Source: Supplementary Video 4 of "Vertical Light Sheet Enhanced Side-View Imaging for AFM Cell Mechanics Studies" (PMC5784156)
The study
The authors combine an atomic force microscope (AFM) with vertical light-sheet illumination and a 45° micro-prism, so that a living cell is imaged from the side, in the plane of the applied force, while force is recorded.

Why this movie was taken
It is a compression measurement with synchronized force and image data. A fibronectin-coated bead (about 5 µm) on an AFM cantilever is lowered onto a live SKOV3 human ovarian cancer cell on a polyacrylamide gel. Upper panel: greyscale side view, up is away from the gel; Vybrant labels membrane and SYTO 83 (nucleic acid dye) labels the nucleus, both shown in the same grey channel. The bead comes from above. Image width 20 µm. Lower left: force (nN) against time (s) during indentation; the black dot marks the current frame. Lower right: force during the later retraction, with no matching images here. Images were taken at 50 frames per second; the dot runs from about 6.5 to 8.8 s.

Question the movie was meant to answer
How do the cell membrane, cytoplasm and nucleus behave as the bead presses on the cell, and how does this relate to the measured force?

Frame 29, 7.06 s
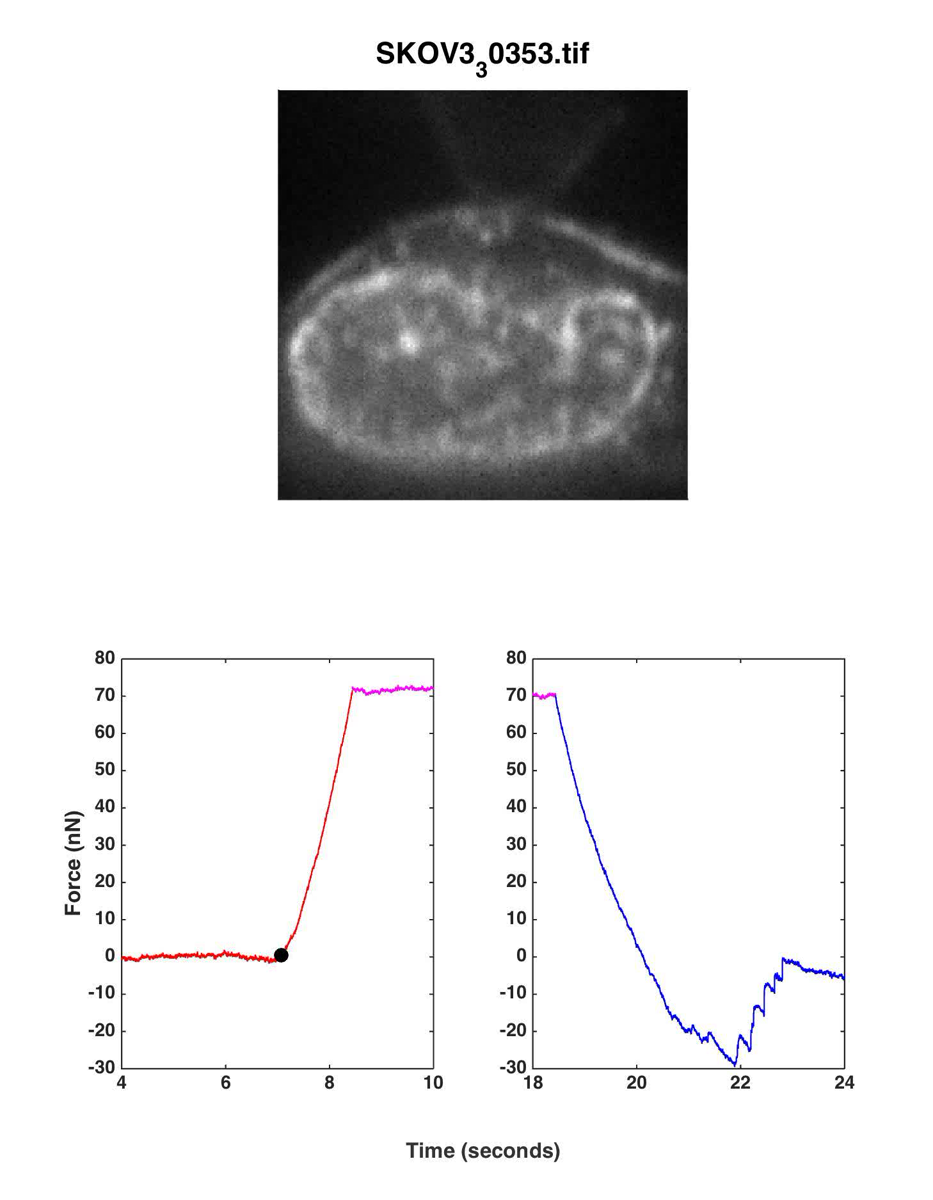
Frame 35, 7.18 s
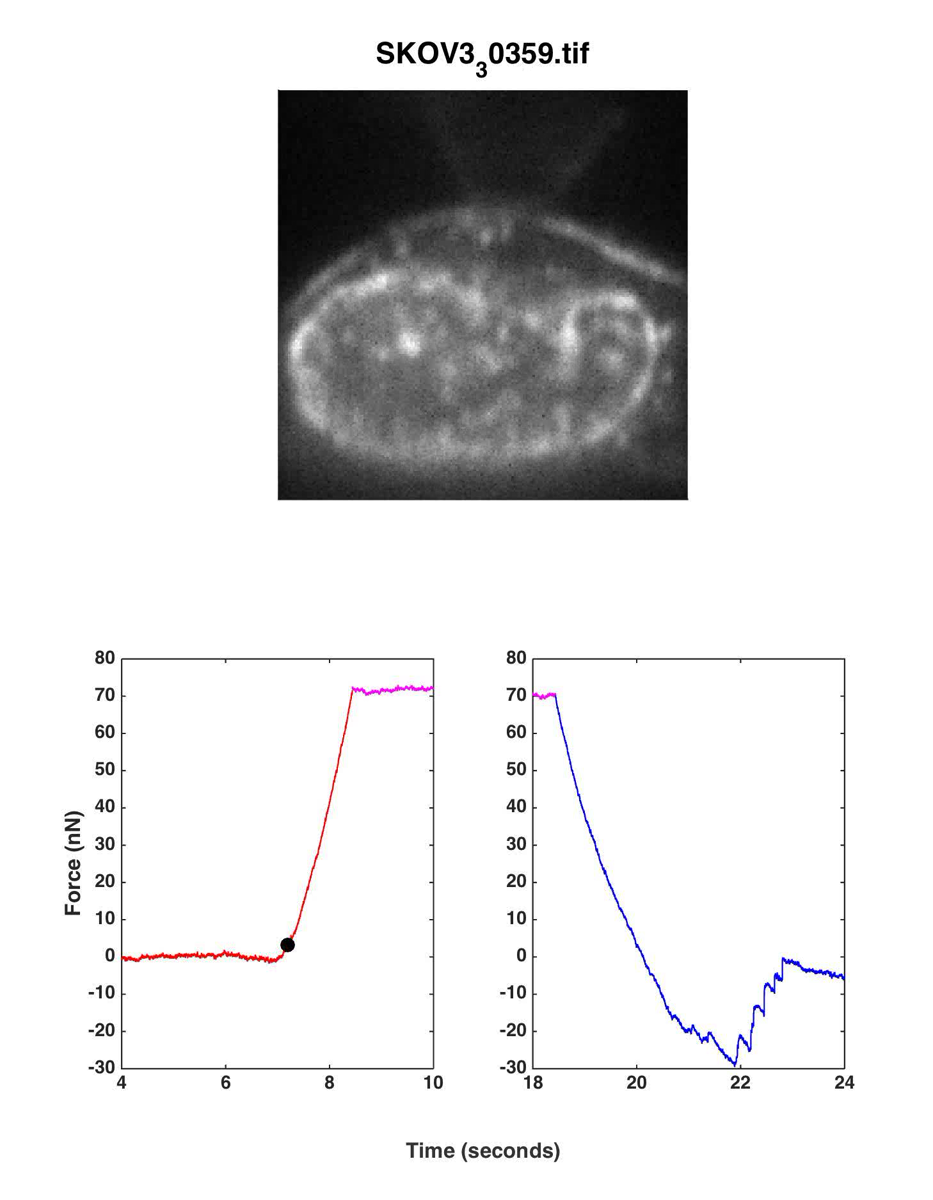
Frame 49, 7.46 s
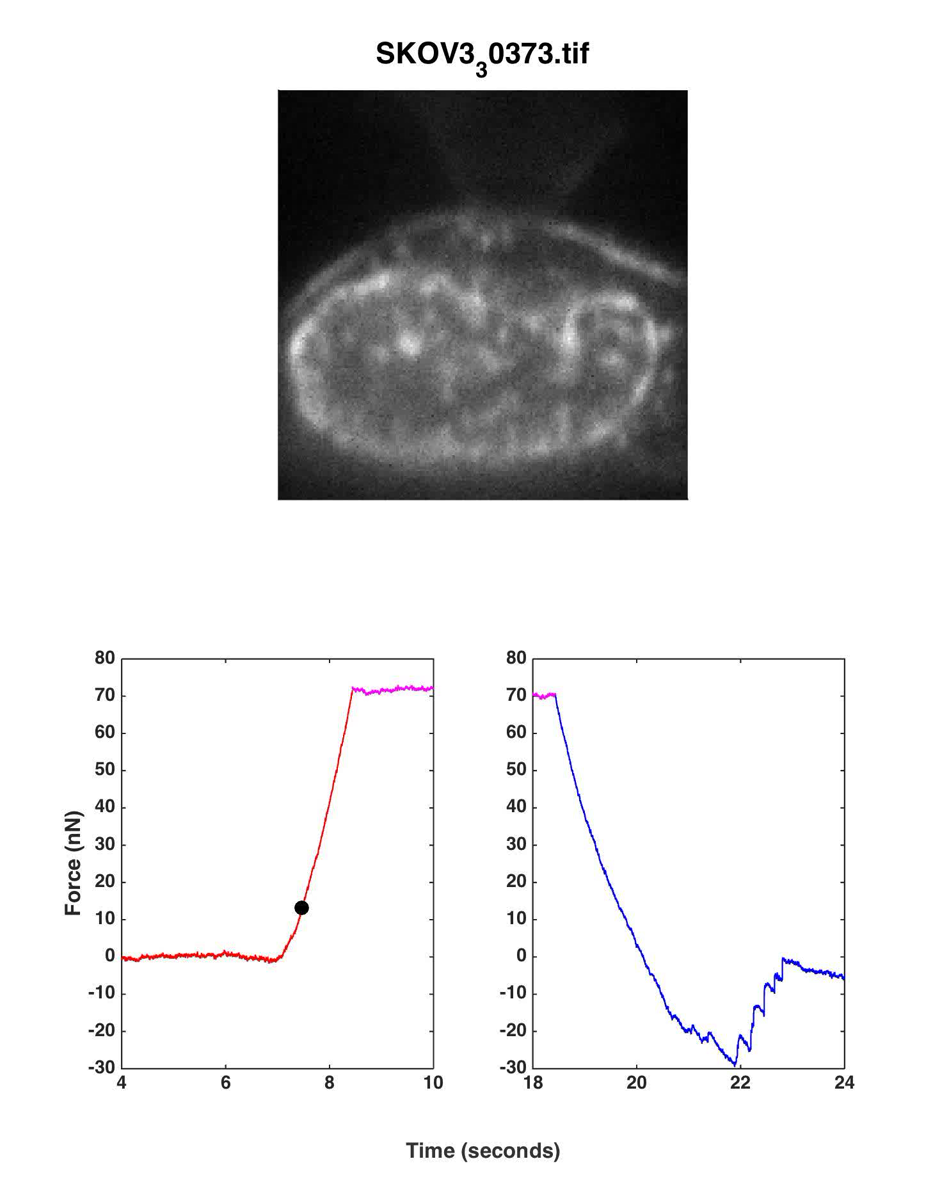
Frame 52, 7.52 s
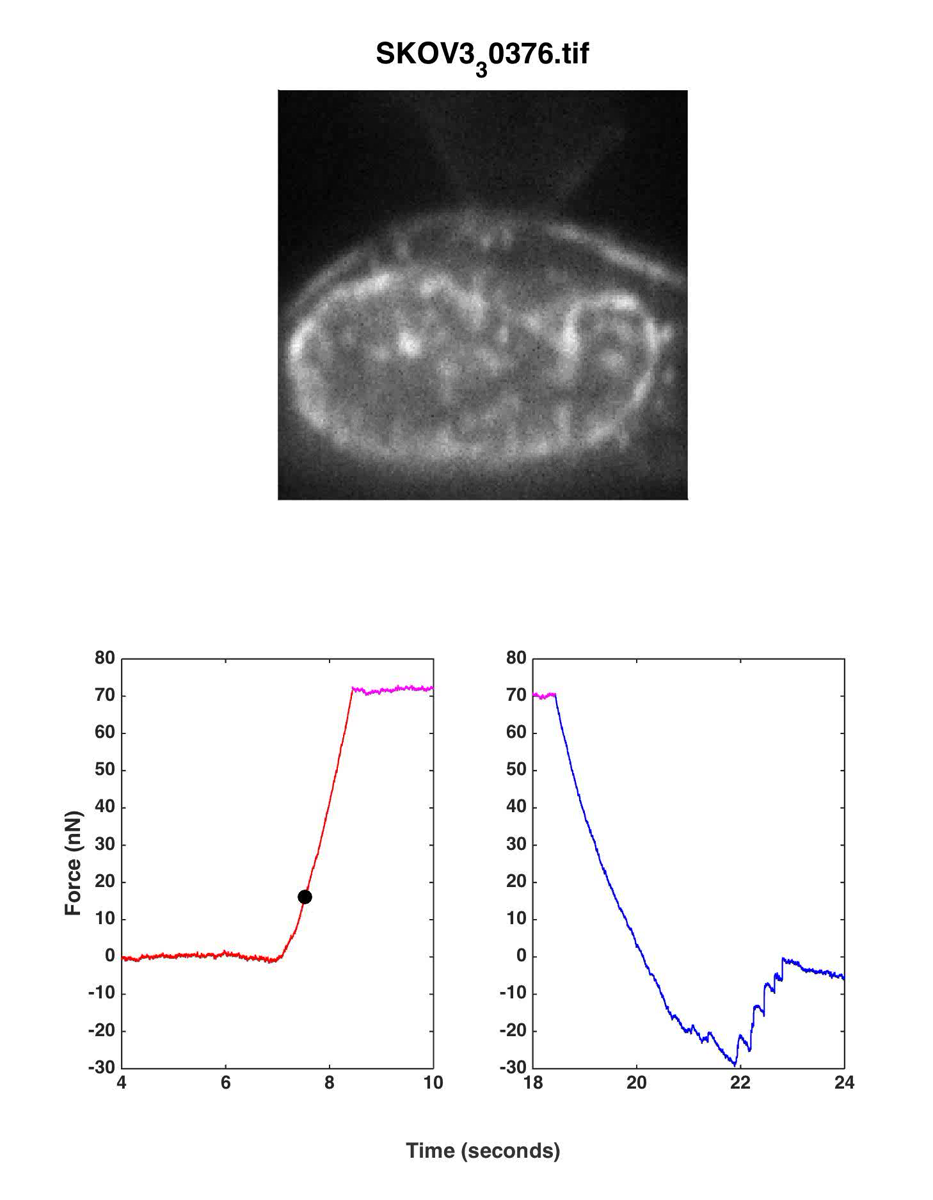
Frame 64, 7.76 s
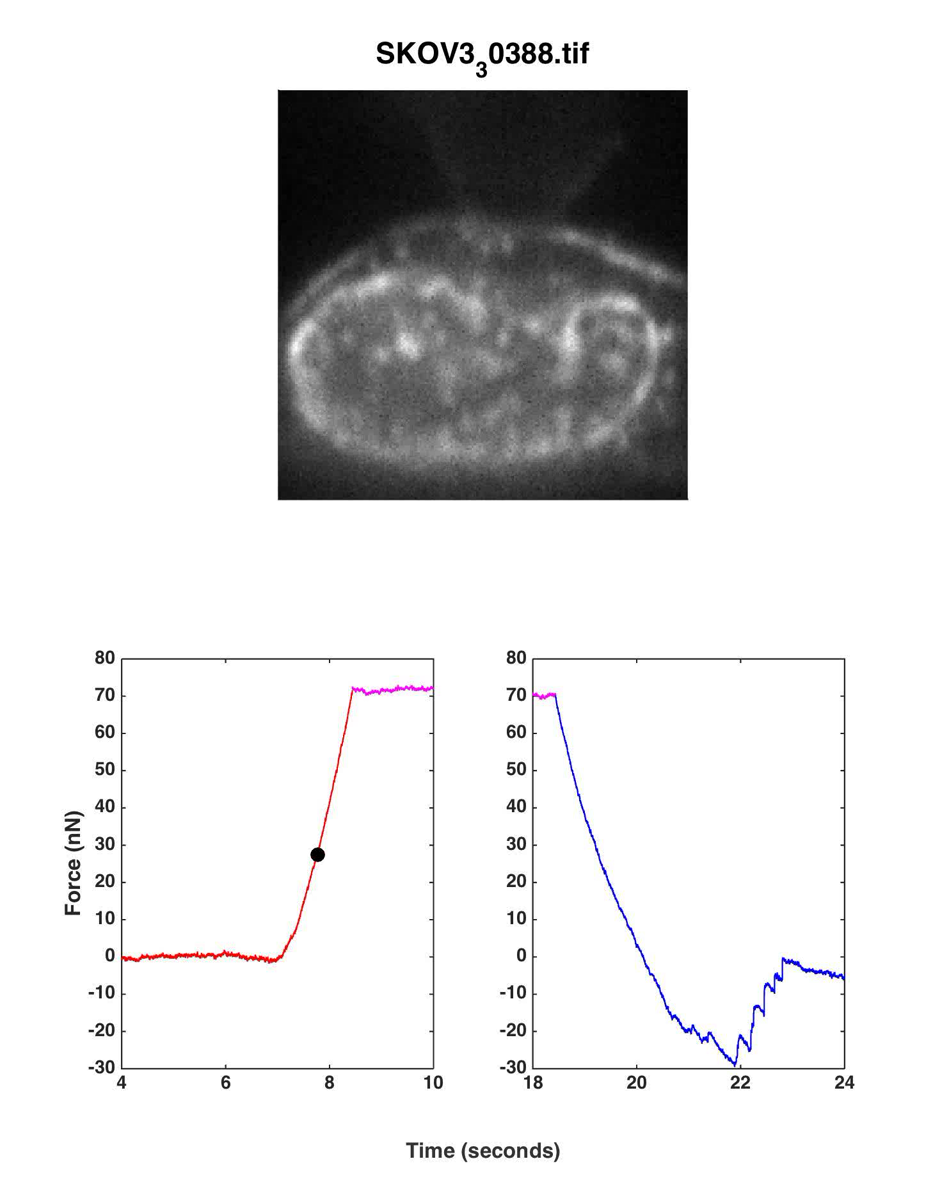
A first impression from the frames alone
The nucleus moves almost from first contact and loses height nearly in proportion to force, with no separate nuclear stage. The puncta, fold floor and upper nuclear rim are already slightly displaced at 7.18 s (about 4 nN above contact baseline), while micrometres of cytoplasm still separate bead and nucleus. Nuclear height then falls at roughly 0.6-0.7 µm per 100 nN up to 72 nN. A cortex-cytoplasm-nucleus sequence would predict a delay and then a change of slope. Near-linear nuclear flattening under a widening contact suggests that a roughly constant share of load reaches the nucleus early, through pressurised or gel-like cytoplasm. That share is inferred, because displacement is not force. The earliest shifts are far below optical resolution and rest on averaging.

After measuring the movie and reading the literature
Nucleus begins to flatten before force steepens
In the one loading run available, parts of a cancer cell's nucleus flatten soon after a bead touches the cell and in proportion to force, although one shoulder of the nucleus lags, so the sharp late onset described by the paper fits only part of it.

First, what counts against the finding. It rests on one cell and one loading run. Retesting by region, I found that the nucleus does not respond as one body: two of four upper-rim patches lag. The left rim fits a threshold of 2.6-2.8 nN and the left fold shoulder 4.4 nN. Repeats in other cells, other speeds, off-nucleus sites and perturbed cells are needed for any mechanism and are not in the movies.

What stands is narrower. The paper says that the nucleus shows no appreciable compression until the force curve steepens. I registered rims, fold and internal spots in all 116 frames. The nucleus also sinks and the cell tilts, so I used height, upper minus lower rim. The movie reproduces the steepening: contact at 7.02 s, kink at 7.35 s, loading rate doubled. Before that kink, height has fallen by 37-39±3 nm at the fold floor, 19-21±3 at the left rim, 14-16±3 at the right rim, and a marginal 15-17±7 at the shoulder. Block-bootstrap limits exclude onset at the kink force in all eight patch pairs. At the floor and right rim, height follows force from contact; at the floor the slope is equal either side of the kink (7.86±0.68 and 7.43±0.08 nm/nN). Injected shifts were recovered to about 5%, and bead glow would bias the other way.

Why would the paper see a delay? Its height comes from one vertical column, drawn, by my estimate, near the lagging shoulder, where my columns at 460-500 px also fit late thresholds. Its signal before the kink, under 1%, lies near its scatter. So the paper may be right for that column and wrong for the nucleus. That figure and movie are one run is probable, not proven, and force scales differ between movies and figures.

On unloading in a second run of apparently the same cell, fold-floor height is near linear through zero force, but the far right rim does not flatten and adhesion had formed. Video 3 has no force and begins with common sinking.

The first reader's interpretation is partly supported. Early transfer is the natural reading; a constant share of load is not shown, and pressurised or gel-like cytoplasm is untested. Elastic stress spreading, ordinary mechanics, suffices. I found no paper reporting this (searches 24-26, 28-30, 33, 38, 39), but coverage was limited.

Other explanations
1. Delayed nuclear stage at the force kink (the paper's reading). For: Fig 3c flat until 1.0 s; the fold shoulder and columns 460-500 px behave like this, and Fig 3e's yellow bar lies near there by my estimate (about 470 px). Against: floor and both outer rim patches lose height before the kink, and block limits exclude 8.3 nN in 8 of 8 pairs. As a description of the whole nucleus 10%; as a local description of the left shoulder about 50%.
2. Sinking, tilt or drift read as strain. For: lower rim sinks, cell tilts. Against: lower-rim subtraction leaves the loss. About 6% for height; certain contributor to raw displacement.
3. Tracker or bead-glow bias. Wrong sign, a few nm; injection recovered. 3%.
4. Column artefact: on a sloped rim, sideways motion (about -200 nm at the shoulder) shifts a single-column peak. May explain the scattered columns, but not the shoulder patch, which was tracked in 2D and still lags.
5. Pressurised or poroelastic cytoplasm as the route, about 20%; direct cortex-nucleus tether, about 15%. Neither tested.
6. Out-of-plane motion: untestable in one plane.

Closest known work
Nearest opened: PMC5784156, the source; same measurement, opposite conclusion. What is left as new is narrow: height against force with several regions of the nucleus, showing loss before the force kink and regional differences in onset.
PMC13008352 (opened, passages): AFM indentation of HeLa cells treated as poroelastic, with height changes of surface beads away from the tip; the passages seen do not track nuclear height against force.
PMC7234992 (opened, passages): later AFM-light sheet instrument, same group; no nuclear strain-force curve in passages seen.
PMC12308074, PMC12560078, PMC6942797 (abstract openings only): nuclear/cytoplasmic strain in stretch; nanoneedle nuclear elasticity; finite element cell indentation.
From memory, a later paper of this group on nuclear morphology under AFM may hold such curves; searches 28 and 33 did not return it.

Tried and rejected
- 'No delay anywhere in the nucleus', my first version: rejected after block bootstrap by patch and a 12-column scan.
- Raw displacement as nuclear compression: sinking and tilt.
- Ordinary bootstrap limits: replaced by block bootstrap, since residual lag-1 correlation is 0.04-0.41.
- A constant share of load: height loss/apical motion varies with patch and force (0.11-0.20 for one punctum, 0.50-0.27 for the other), so the first reader's 'roughly constant share' is not shown. Puncta themselves give onset 3.1 and 0 nN.
- Gap between punctum 485 and fold floor: fitted onset 7.1 nN; the cytoplasm there shortens later than the nucleus begins to move, unexplained and dependent on punctum depth.
- Single-column kymographs: columns 485/505/520 disagree in regime I, and 505 already loses 0.7% before contact.
- Video 3 as replicate: no force, common sinking; its bead-tip track jumped and was discarded.
- Video 5 first load ran out of memory, redone.

